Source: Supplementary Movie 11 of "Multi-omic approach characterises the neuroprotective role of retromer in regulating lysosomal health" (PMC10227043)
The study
The authors remove VPS35, a core subunit of the Retromer complex that sorts membrane proteins in the endo-lysosomal network, from H4 human neuroglioma cells. They compare these knockout cells with wild-type and rescued cells using proteomics, RNA sequencing and microscopy.

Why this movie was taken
It is part of a live-imaging set comparing lysosomal compartments in wild-type and VPS35-knockout cells. This is a close-up of one VPS35-knockout H4 cell co-transfected with LAMP1-GFP (green, labels the membrane of LAMP1-positive late endosomal and lysosomal compartments) and mCherry-LC3 (autophagy marker). Only the GFP channel is shown, in a single panel; companion movies show the mCherry and merged channels. Spinning disk confocal, 37 °C, captured at roughly 2 frames per second; the printed clock (h:mm:ss) runs from 0:00:00 to 0:05:01. Scale bar 1 µm. Live imaging used either amino acid-free starvation medium or full medium; which one applies here is not stated.

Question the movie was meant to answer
How do the shape, size and position of LAMP1-positive compartments behave over about five minutes in a cell lacking VPS35?

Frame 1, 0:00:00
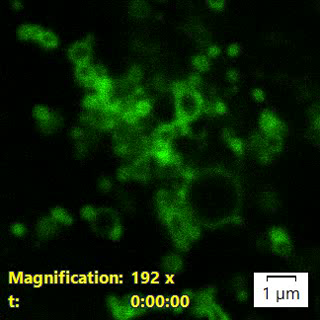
Late endosomes and lysosomes form the degradative end of the endocytic and autophagic pathways: they receive cargo by fusion, shed membrane by tubulation and fission, and move along microtubules through dynein and kinesin. Retromer, built around VPS35, normally retrieves selected membrane proteins from endosomes before they are degraded. In other work its loss leaves RAB7 overactive and accumulated on lysosomes [PMC5770787]; here the movie asks how LAMP1 compartments behave over five minutes without it.

LAMP1-GFP sits in the limiting membrane, so a compartment with a resolvable lumen appears as a ring. This knockout cell starts with a very mixed population. Many compartments are compact, about 0.5 µm across and scattered singly, while others are packed into a dense central cluster, perhaps perinuclear, where separate, touching and fused organelles cannot be told apart. One vacuole within the cluster has a clear lumen and is about 1 µm wide. Beside the cluster, a much larger one, about 1.8 µm, has a faint LAMP1 rim. LAMP1 is probably sparse in that membrane rather than out of focus, because the companion LC3 channel outlines the same vacuole sharply; it is autophagic, perhaps an autophagosome, amphisome or early autolysosome. A smaller faint-rimmed vacuole, without such an LC3 rim, carries two LAMP1-rich spots, either docked lysosomes or membrane domains. A single frame cannot show fusion, and without a wild-type cell the enlargement cannot be assigned to VPS35 loss.

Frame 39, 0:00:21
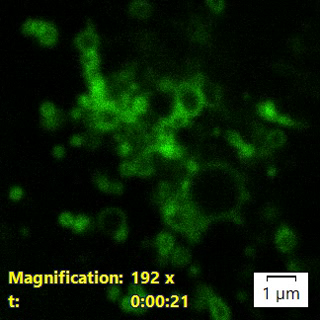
The LAMP1 network is keeping its large vacuoles in place while small late endosomes and lysosomes travel around them. Over 21 s the nearly 2 µm vacuole and the 1 µm one in the cluster barely change, whereas compact compartments at the periphery shift by up to a micrometre or more or leave the plane, probably carried by microtubule motors.

At the outer edge, one compartment draws out a tapering tail about 1 µm long in the last few seconds. This could be motor-pulled tubulation, which would mean some membrane remodelling continues without VPS35, but a stretched or passing organelle would look similar. At the cluster's edge, an arm appears by about 10 s and two small compartments lie apart from it by the end. Small bodies were already nearby, so brief contact is as plausible as fission.

The smaller faint vacuole has lost one of its two spots while keeping its ring, which favours a docked lysosome that moved off; the other stays attached. No fusion is resolved.

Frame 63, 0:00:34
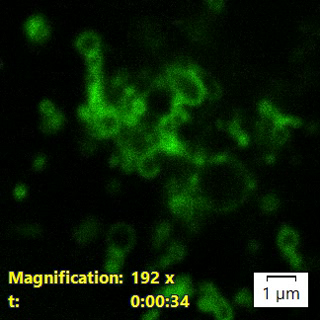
The small LAMP1 compartments keep docking on and leaving the vacuoles, and the vacuoles mostly do not absorb them. On the smaller faint vacuole, the attached lysosome is joined by a second by 25 s. The two separate around the rim, then line up as a short chain on one side by 30 s. The ring keeps its size and faint LAMP1, so full fusion with membrane mixing is unlikely; tethering, or brief kiss-and-run fusion, fits better.

The peripheral compartment pulls its tail back in. The tail necks down to a bead that stands clear of the parent body by a narrow gap at 22–24 s, then returns and folds into it by 25–26 s, so retraction fits better than scission, with a connecting thread probably too thin to resolve. A branched extension stands there by 34 s. That favours short-lived tubulation, though crossing neighbours remain possible. By contrast, the cluster's 2 µm arm persists, ending in a small ring, and could be a tubule or a row of docked organelles.

The 1 µm vacuole becomes oval, probably pulled or pressed by adjoining membrane, while the largest vacuole drifts slightly without clear growth. A nearby ring sharpens and then blurs, more likely through focus than formation and collapse.

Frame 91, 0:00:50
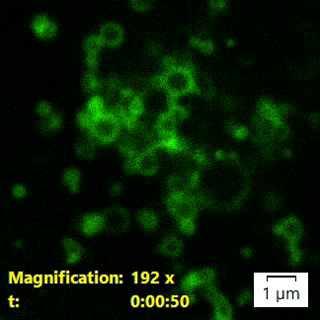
Small lysosomes are now clustering with one another rather than feeding the vacuole they surround. The two chained on the smaller faint vacuole separate by 37 s. By 47 s a lower body meets another beside the rim, and by 50 s they form one larger, LAMP1-rich compartment. This is a candidate for lysosome-lysosome fusion, although tight docking below the resolution limit would look the same. The vacuole's rim stays faint, further evidence against full membrane mixing.

The cluster's arm bends and becomes beaded, thinning at its base while its terminal ring swings aside. That favours a chain of tethered organelles, or a tubule constricting before fission; no clean break is resolved. At the periphery, one branch of the extension lies apart by 39 s, moves outward and is gone by 45 s, consistent with tubule scission or a passing organelle.

The 1 µm vacuole rounds up again, so its oval shape was probably transient deformation by neighbours. The largest vacuole stays put.

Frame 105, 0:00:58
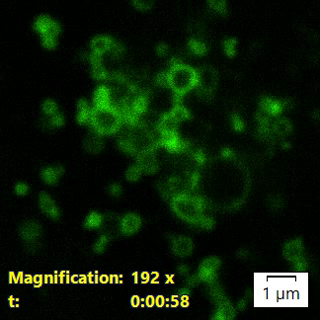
The lysosomes around the smaller faint vacuole are separating again, so contact here is reversible. The merged-looking compartment at 50 s stretches along the rim and by 55 s resolves into two smaller bodies, which weakens my earlier fusion candidate: tight docking now fits better, although brief fusion followed by fission is possible. Meanwhile a lysosome with a resolved lumen moves in on the vacuole's opposite side. The vacuole's rim fades, probably by leaving focus, and neither neighbour visibly absorbs it.

In the lower cluster, a compact LAMP1 mass opens into a ring with a tapering tail. The tail points toward a neighbouring vacuole at 54 s, then swings aside within about 4 s. This suggests a mobile tubule, or a docked lysosome pivoting on its tether.

The cluster's arm shortens and bends; its terminal ring dims while the adjoining body resolves a lumen, favouring a chain of separate organelles. The largest vacuole still holds its place and size.

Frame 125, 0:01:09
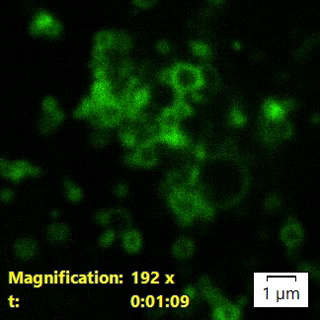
Small lysosomes keep trading partners, here through rods that form and part within seconds. Beside the cluster's arm, a small lobed rod extends toward a LAMP1-rich peripheral compartment and bridges the roughly 2 µm between them at 1:06–1:07. By 1:08 the bridge is gone and a lump sits on the peripheral compartment, so a stretched rod that docked, or a short-lived tubule that retracted, would fit.

On the cluster's other side, a compact compartment becomes a thin rod by 1:02 and splits into two bodies by 1:05–1:06. One stays. The other drops from view, and a similar body then moves about 1 µm in under a second, meets a compact lysosome by 1:08 and is no longer distinct by 1:09. Scission and motor-driven transfer fit, but the receiving lysosome brightens by only about a tenth, well short of the fragment's own signal, so complete merging is not established.

On the smaller faint vacuole, one docked lysosome draws out a tail from about 1:00, separates by 1:04 and travels roughly 1 µm away with the tail leading, as expected if a motor pulls on its membrane. The vacuole's rim then becomes clear again, supporting focus as the reason it faded earlier. At the periphery, two compartments meet by 1:00, fold into a lobed body and move outward together by nearly 1 µm; shared transport argues for firm tethering or fusion. The largest vacuole is stable, although a spot on its rim disappears.

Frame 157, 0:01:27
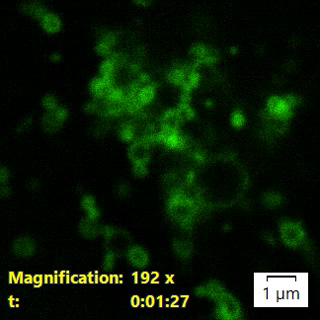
A mobile lysosome now visits the largest vacuole and leaves it essentially unchanged. A LAMP1-rich rod reaches its rim between 1:12 and 1:18, where it lies flat against the membrane, then swings up and stretches away from the vacuole. It touches a compact lysosome by 1:25 and is gone by 1:27, while a small body lies on that lysosome's far side at 1:26, so the rod may have merged, moved on or left the plane. The vacuole keeps its size and faint rim, so docking followed by departure fits better than full fusion; transfer of contents by kiss-and-run remains possible.

The 1 µm vacuole loses its clear ring between 1:18 and 1:27, leaving separate LAMP1-rich patches. Tilting out of focus is likely, but shrinkage or fission cannot be excluded, so its earlier stability is now less certain. A lower ring in the cluster gains a bud-like body by about 1:18 that persists, either a short tubule or a docked lysosome.

Around the smaller faint vacuole, a dim compartment travels about 1 µm inward and joins a chain of small lysosomes by 1:24, suggesting transport followed by tethering. At the periphery, a lobed body resolves into several by 1:12, favouring tethered organelles over complete fusion.

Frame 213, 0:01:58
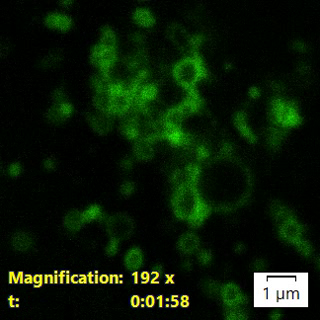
The largest vacuole keeps receiving small LAMP1 visitors without growing. A small body lying about 1 µm off its rim at 1:38 is probably the one docked there by 1:43, and the spot is gone by 1:48. Another appears on the lower rim at 1:53 and also leaves. The rim stays faint, so reversible docking still fits better than full fusion, though kiss-and-run remains possible.

The 1 µm vacuole regains its clear ring by 1:38 and keeps it to 1:58, still standing on the same narrow stalk to the cluster. Its LC3 signal, seen in the companion channel, is present at that place before and after the ring returns, so its loss by 1:27 is better explained by tilt or overlap than by shrinkage or fission. Near the ring's base, a thin curved extension reaches out at 1:53 and is gone by 1:58, suggesting a short-lived tubule.

Beside the largest vacuole, a lumen-bearing compartment sharpens and becomes oval, perhaps squeezed by its neighbours. A compact lysosome becomes a rod by 1:32 and varies in length afterwards, through stretching or tilting. The smaller faint vacuole's ring is clear again, with lysosomes still chained beside it.

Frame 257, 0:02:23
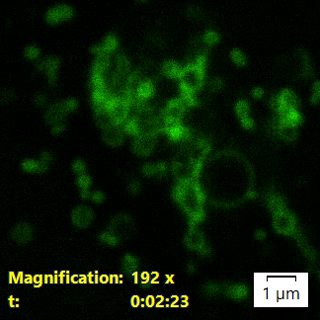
LAMP1-positive membrane is still being drawn into tubules and possibly divided in this VPS35-knockout cell. The clearest case is a ring-shaped compartment at the periphery: it lengthens at both ends, and by about 2:14 one end is a smooth tail at least 1.5 µm long that runs out of the field and persists to 2:23, probably under motor pull.

Beside the smaller faint vacuole, a lysosome touching a round compartment stretches into a rod by 2:02. It swings outward by 2:07 and pulls clear by 2:11, more than 1 µm long. By 2:19–2:23 the rod is beaded with a small body at its end, suggesting a tubule constricting or dividing, though a chain of tethered lysosomes moving together would look similar. The round compartment left behind keeps its size.

The lumen-bearing compartment beside the largest vacuole joins the ring below it through a narrow neck by 2:15, by contact or tubulation. A short rod lies off its side at 2:23, perhaps shed membrane. The largest vacuole itself is unchanged, with a new spot on its rim.

The 1 µm vacuole loses its clear lumen again by 2:05, as a LAMP1-rich body gathers at its side. LC3 remains at that place, so overlap or tilt fits better than collapse.

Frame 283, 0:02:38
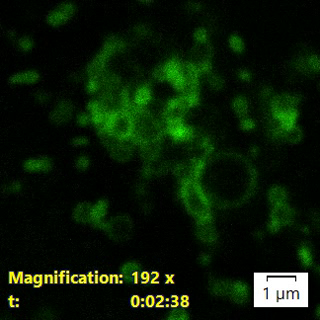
LAMP1 membrane is both retracting and separating, and a peripheral tubule gives the best scission candidate so far. The long smooth tail on the peripheral ring compartment stays attached until about 2:29, parts from its base at 2:30–2:31, and the detached length condenses where it lies into a compact, brighter body that is still there at 2:38. Following the fragment through the break favours scission over a passing lysosome, although a second organelle that had only been touching would look similar.

The beaded rod near the round compartment breaks up by 2:25: its outermost bead stays behind while the rest draws back as a lobed body and docks on the round compartment by 2:28. Scission fits here too, but the lower beads' return as lobes favours tethered lysosomes letting go of one another. By 2:38 this body bridges the round compartment and the smaller faint vacuole without visibly merging with either.

In the cluster, a ring about 0.8 µm wide gradually resolves from 2:28, while another lumen is obscured by 2:35. Organelles shifting through focus explain both more simply than fusion or collapse. The largest vacuole loses its rim spot early and keeps its size.

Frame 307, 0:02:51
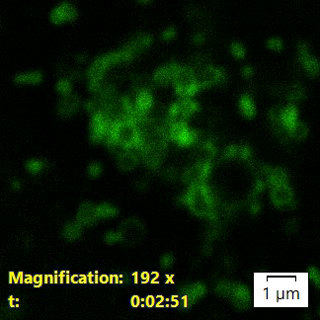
A dumbbell-shaped lysosome between the cluster and the peripheral mass rounds up. Its two lobes, joined by a narrow waist at most at 2:38, close up by 2:42 and become a single, brighter oval body about 0.7 µm long by 2:43, which lasts to 2:51. Fusion of two tethered lysosomes would look like this. However, the lobes have stayed in contact since the rod seen there at 1:58 first pinched at about 2:03, so one organelle changing shape fits equally well.

The LAMP1-rich mass at the periphery seems to send out a rod that reaches about 2 µm by 2:44, then disappears by 2:47. A compact body remains near its outer end. Motor-pulled tubulation with scission fits, but so does an elongated lysosome passing by. On the side of the cluster away from the largest vacuole, a smooth arm lengthens more slowly, by about 1 µm, either growing or swinging into focus.

The largest vacuole gathers several neighbours: small bodies on its rim and a lobed compartment that moves in and touches it by about 2:47. Its LAMP1 rim then becomes patchy while its LC3 rim stays even and sharp in the companion channel, so docked bodies explain the patches better than defocus. Meanwhile the bridge to the smaller faint vacuole parts by 2:42, leaving a body docked there, which again favours tethering.

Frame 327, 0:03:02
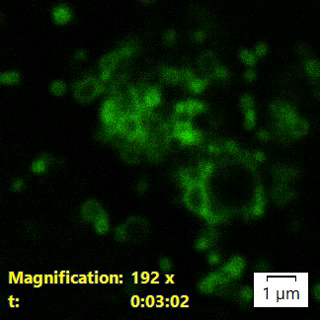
The small LAMP1 compartments remain motile and loosely tethered, while the largest vacuole persists. Its outline becomes more continuous, with a LAMP1-rich arc where small bodies had docked. The arc lies about 0.2 µm outside the LC3-marked rim in the companion channel, which favours lysosomes spread along the vacuole over LAMP1 mixing into its membrane; the size barely changes. The lobed neighbour fades.

The oval lysosome formed at 2:43 can be followed without a break. It holds its shape until about 2:58, then stretches into a waisted rod about 1.4 µm long by 3:00 and puts out a fine curved tail with a small body at its tip by 3:01–3:02. Its lobes stay joined, so it is either one deformable organelle or a firmly tethered pair, and fusion is neither confirmed nor overturned.

Below the largest vacuole, a faint extension gives way to a row of separate bodies by 3:01, compatible with tubule breakup or lysosomes moving in file. A compact lysosome also travels about 1 µm to the cluster and is lost at its edge by 2:58, through docking, fusion or defocus.

The cluster's smooth arm keeps its length until about 2:58, then shortens; retraction or tilting fits, and no fragment is seen separating. A faint compartment meets its base and resolves as a ring.

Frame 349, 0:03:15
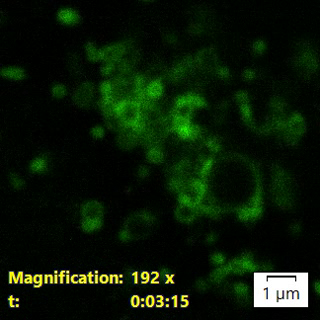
The waisted rod between the cluster and the peripheral mass draws out membrane toward its neighbour again. Its earlier tail has gone and it is blunt-ended from about 3:05 to 3:12. By 3:15 it has a narrow curved tail, just under 1 µm long, reaching a compartment in that mass. Motor-pulled tubulation fits, and two tails from the same organelle within 15 s suggest repeated pulling, though whether the membranes join is unresolved.

Beside the largest vacuole, a small body below resolves a lumen by about 3:08, moves up and docks under the neighbouring ring by 3:15, with both lumens distinct, so tethering fits better than fusion. The vacuole keeps its size. Its upper rim smooths while LAMP1 signal thickens at one lower corner, probably from docked lysosomes.

In the cluster, the arm branches, a lumen clears, two compact bodies appear at the edge and the ring at the arm's base blurs, all around 3:08. Such synchrony points to a focal shift more than to budding, though the arm's branch keeps extending until about 3:11 and may be real remodelling.

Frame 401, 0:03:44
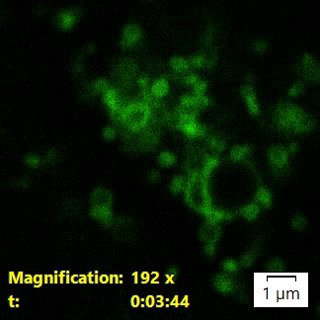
The largest vacuole holds its size while its contacts rearrange, and the LAMP1-rich corner noted at 3:15 now looks like docked lysosomes. That signal spreads along the rim by 3:24, gathers at the corner again by 3:34, and separates into two round bodies by 3:44. Another body appears on the upper rim.

The neighbouring ring is round at 3:24, then flattens against the vacuole into a teardrop and finally a narrow lens. Its lumen stays separate, so an enlarging tethered contact or crowding fits better than fusion. The small ring beneath it moves down but stays near the vacuole, with a small body on its far side by 3:39.

The thin link toward the peripheral mass is gone by 3:20 while its rod persists, consistent with brief tubulation, though defocus could hide it. A bright lysosome shifts around the round compartment without visibly merging. The smaller faint vacuole loses its ring by 3:44, probably through defocus.

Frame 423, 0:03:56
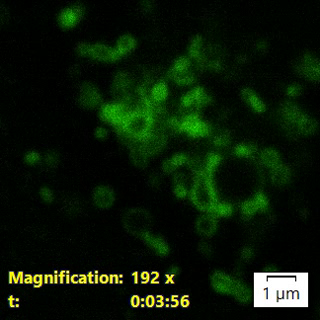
Lysosomes are being handed between vacuoles without being absorbed. The LAMP1-rich lysosome on the round compartment slides off by 3:46 and sits on the smaller faint vacuole by 3:48. That vacuole's ring is back at about its former size, supporting defocus as the reason it vanished. From 3:54 the lysosome lengthens along the rim, then points away as a rod about 1 µm long, probably pulled by a motor while still tethered.

At the periphery, a compact compartment resolves a small lumen by 3:50 and gains an arm by 3:52 that exceeds 1 µm by 3:56. Rapid tubulation fits, but a faint elongated organelle nearby at 3:46 may instead have docked. In the cluster, an extension reaches outward by 3:54, then resolves into separate bodies, through division or as a chain loosening.

The lens-shaped ring beside the largest vacuole reopens into a teardrop, so its flattening was reversible. The two corner bodies press together but stay lobed, and the vacuole keeps its size.

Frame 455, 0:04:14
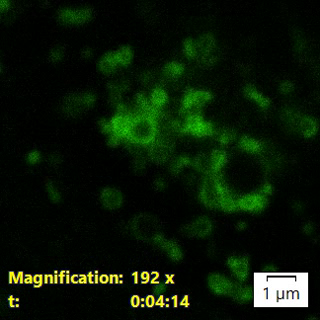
Docked lysosomes are gathering along the largest vacuole's lower rim while other attachments loosen. The body under the teardrop-shaped ring and the lobed pair at the corner are separated by a gap until about 4:02, which narrows and becomes a continuous LAMP1-rich band by 4:14. Close packing fits, but fusion between these lysosomes is possible. The vacuole keeps its size and its far rim stays faint, arguing against their membrane spreading into it. The teardrop's lumen blurs only at 4:14, probably through defocus.

The small ring below fades from 4:02, then reappears and by 4:14 sits clear of the teardrop with a short tail, so its tether probably released.

At the periphery, the arm folds or retracts by 4:02, leaving a two-lobed body. In the cluster, a rod well over 1 µm long forms by 4:05 and parts into separate bodies by 4:11, through scission or a chain loosening. The lysosome on the smaller faint vacuole stretches and shortens without leaving, supporting firm tethering.

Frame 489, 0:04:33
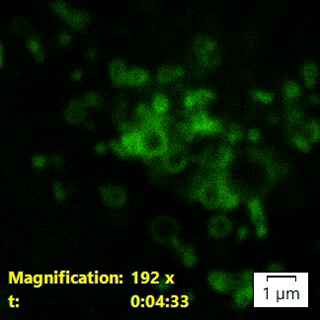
The LAMP1-rich band on the largest vacuole's lower rim comes apart, so it was more likely tightly packed lysosomes than a fused one. Its corner end swings outward by 4:17 and splits from the rest by 4:20. By 4:27 it has become a rod over 1 µm long, probably pulled by a motor, and by 4:33 the rod is pinched into two bodies and nearly clear of the rim. The vacuole's lumen stays open and its LC3 rim stays sharp in the companion channel, so the haze that blurs its LAMP1 outline probably comes from lysosomes just above or below it rather than from defocus.

Membrane also seems to pass between neighbours at the cluster. An extension rises from one compartment by 4:20, its tip becomes bead-like, and by 4:30 the bead sits on a nearby lumen-bearing lysosome. Tubule scission followed by docking fits, as does one small lysosome changing partners.

The smaller faint vacuole moves about 0.7 µm together with its attached lysosome, joined by a narrow neck, which supports firm tethering; the cluster shifts about as far, so part of this is shared drift. A faint ring appearing under the cluster probably came into focus.

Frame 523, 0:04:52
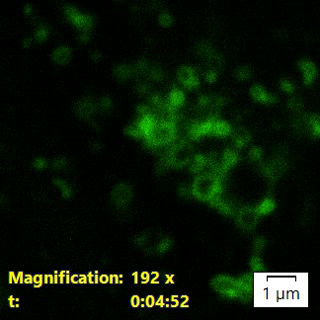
The largest vacuole keeps hold of lysosomes that seemed about to leave. The rod that was nearly clear of its rim at 4:33 did not depart whole: its upper body sits back against the rim from 4:36, while the lower part stays in line beneath until about 4:46. By 4:52 a chain of small bodies reaches down toward the lower mass. Motor pull dividing a tubule fits, as does one tethered lysosome staying while its partners travel on.

The small ring that had drifted free moves about 1 µm between 4:42 and 4:52 and wedges under the vacuole beside that body, its lumen intact, so re-docking fits better than fusion. The vacuole's rim sharpens without a size change.

On the smaller faint vacuole, the neck to its lysosome shortens and the lysosome is against the rim by 4:42, again supporting a firm tether; the ring then turns patchy, probably through defocus. The cluster's clear lumen also blurs by 4:49, more likely a focal shift than collapse.

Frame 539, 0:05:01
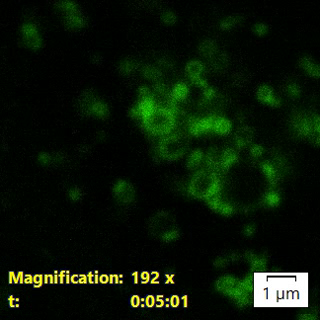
A small lysosome changes partners here in the clearest transfer of the movie. It leaves the teardrop-shaped ring beside the largest vacuole by 4:54, covers about 1.4 µm in roughly 2 s, as expected of a microtubule motor, and pauses. By 4:59 it has docked on the round compartment. At 5:01 it is still a discrete LAMP1-rich spot there, so the membranes have not visibly mixed. At the periphery, several small compartments gather by 4:55 and condense into one lobed body, probably tethered.

The ring wedged under the largest vacuole is lost by about 4:56, leaving a compact body below the rim. Departure or defocus fits better than fusion, as the vacuole does not grow. The cluster's lumen reopens, supporting the focal explanation for its blurring.

Over five minutes, this VPS35-knockout cell keeps motile lysosomes that tether reversibly, while its largest vacuole persists with no confirmed fusion. Whether Retromer loss causes this pattern requires the wild-type and rescue comparisons.

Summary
Late endosomes and lysosomes exchange cargo by fusion, reshape by tubulation and fission, and travel on microtubule motors. In this VPS35-knockout cell, LAMP1-GFP shows compact compartments around a dense cluster and several vacuoles. The largest, about 1.8 µm wide, has a faint LAMP1 rim (0:00) but a strong LC3 rim in the companion channel, so it is autophagic. Small lysosomes repeatedly docked, slid along rims, changed partners and left; one covered about 1.4 µm in 2 s and docked on another compartment (4:54–4:59). Rods, tails and bridges formed and disappeared, mostly within seconds (0:22–0:26, 1:06–1:08, 3:01–3:15), probably motor-pulled tubules, though chains of lysosomes can look similar. The best scission candidate is a peripheral tail that parted at 2:30–2:31. Apparent fusions at 0:50 and 4:14 later came apart and were probably tight docking. The body that rounded up at 2:43 came from a dumbbell-shaped rod and became a waisted rod again by 3:00, so it may be a single organelle. The largest vacuole did not grow while bodies gathered on it. Vacuoles and cluster also drifted together by one to two micrometres, through cell or stage movement.

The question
The movie answers it partly. Shape is very dynamic in small compartments, which alternate between spots, rods and lobed bodies, while the largest vacuole stays round with deformable ring-shaped neighbours (3:24–3:56). Size is mixed, from about 0.5 to 1.8 µm; the largest vacuole's LC3-marked diameter stays at 1.7–1.8 µm to 4:14 and is slightly smaller, about 1.7 µm, afterwards. Position splits in two: the cluster and vacuoles keep their general arrangement while drifting, and small lysosomes move a micrometre or more between them. The companion wild-type close-up differs: a single vacuole with a bright LAMP1 rim holds a smooth tubule several micrometres long for about two minutes and later sends out others, whereas the knockout's largest vacuole is never seen to extend one. Single-plane imaging and dense packing leave fusion, fission and many ring losses unresolved. One cell per genotype, without rescue and with unknown medium, cannot establish what VPS35 loss changes.

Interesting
1. The largest vacuole is rich in LC3 and poor in LAMP1, and the LAMP1 gathered around it by 3:15–4:14 lies mostly about 0.2 µm outside the LC3 rim. It may be an autophagosome, amphisome or early autolysosome collecting lysosomes without fully fusing. The LC3 label and decoration are secure; stalled maturation is a guess. LysoTracker or dextran delivery, syntaxin 17 and RAB7 imaging in three dimensions would test it.

2. Lysosomes change partners without visible membrane mixing (3:46–3:48, 4:54–4:59). Tethering may be outpacing fusion, or kiss-and-run may pass contents unseen. I am moderately confident in reversible contact, not in a fusion defect. Two-colour dextran transfer, LAMP1 photoactivation and HOPS depletion, in knockout, wild-type and rescued cells, would distinguish these.

3. Tubule-like extensions still form on small LAMP1 compartments without VPS35 (2:14–2:31, 3:15), but none is seen on the LC3-rich vacuole. Elsewhere, blocking autolysosome tubulation leaves enlarged vacuoles positive for LC3 and LAMP1 [PMC6697732], so a selective defect in lysosome reformation from autolysosomes would fit. Confidence is low with one cell. Counting tubules per LC3-positive vacuole across genotypes, with KIF5B, WASH and WHAMM markers, would test this.

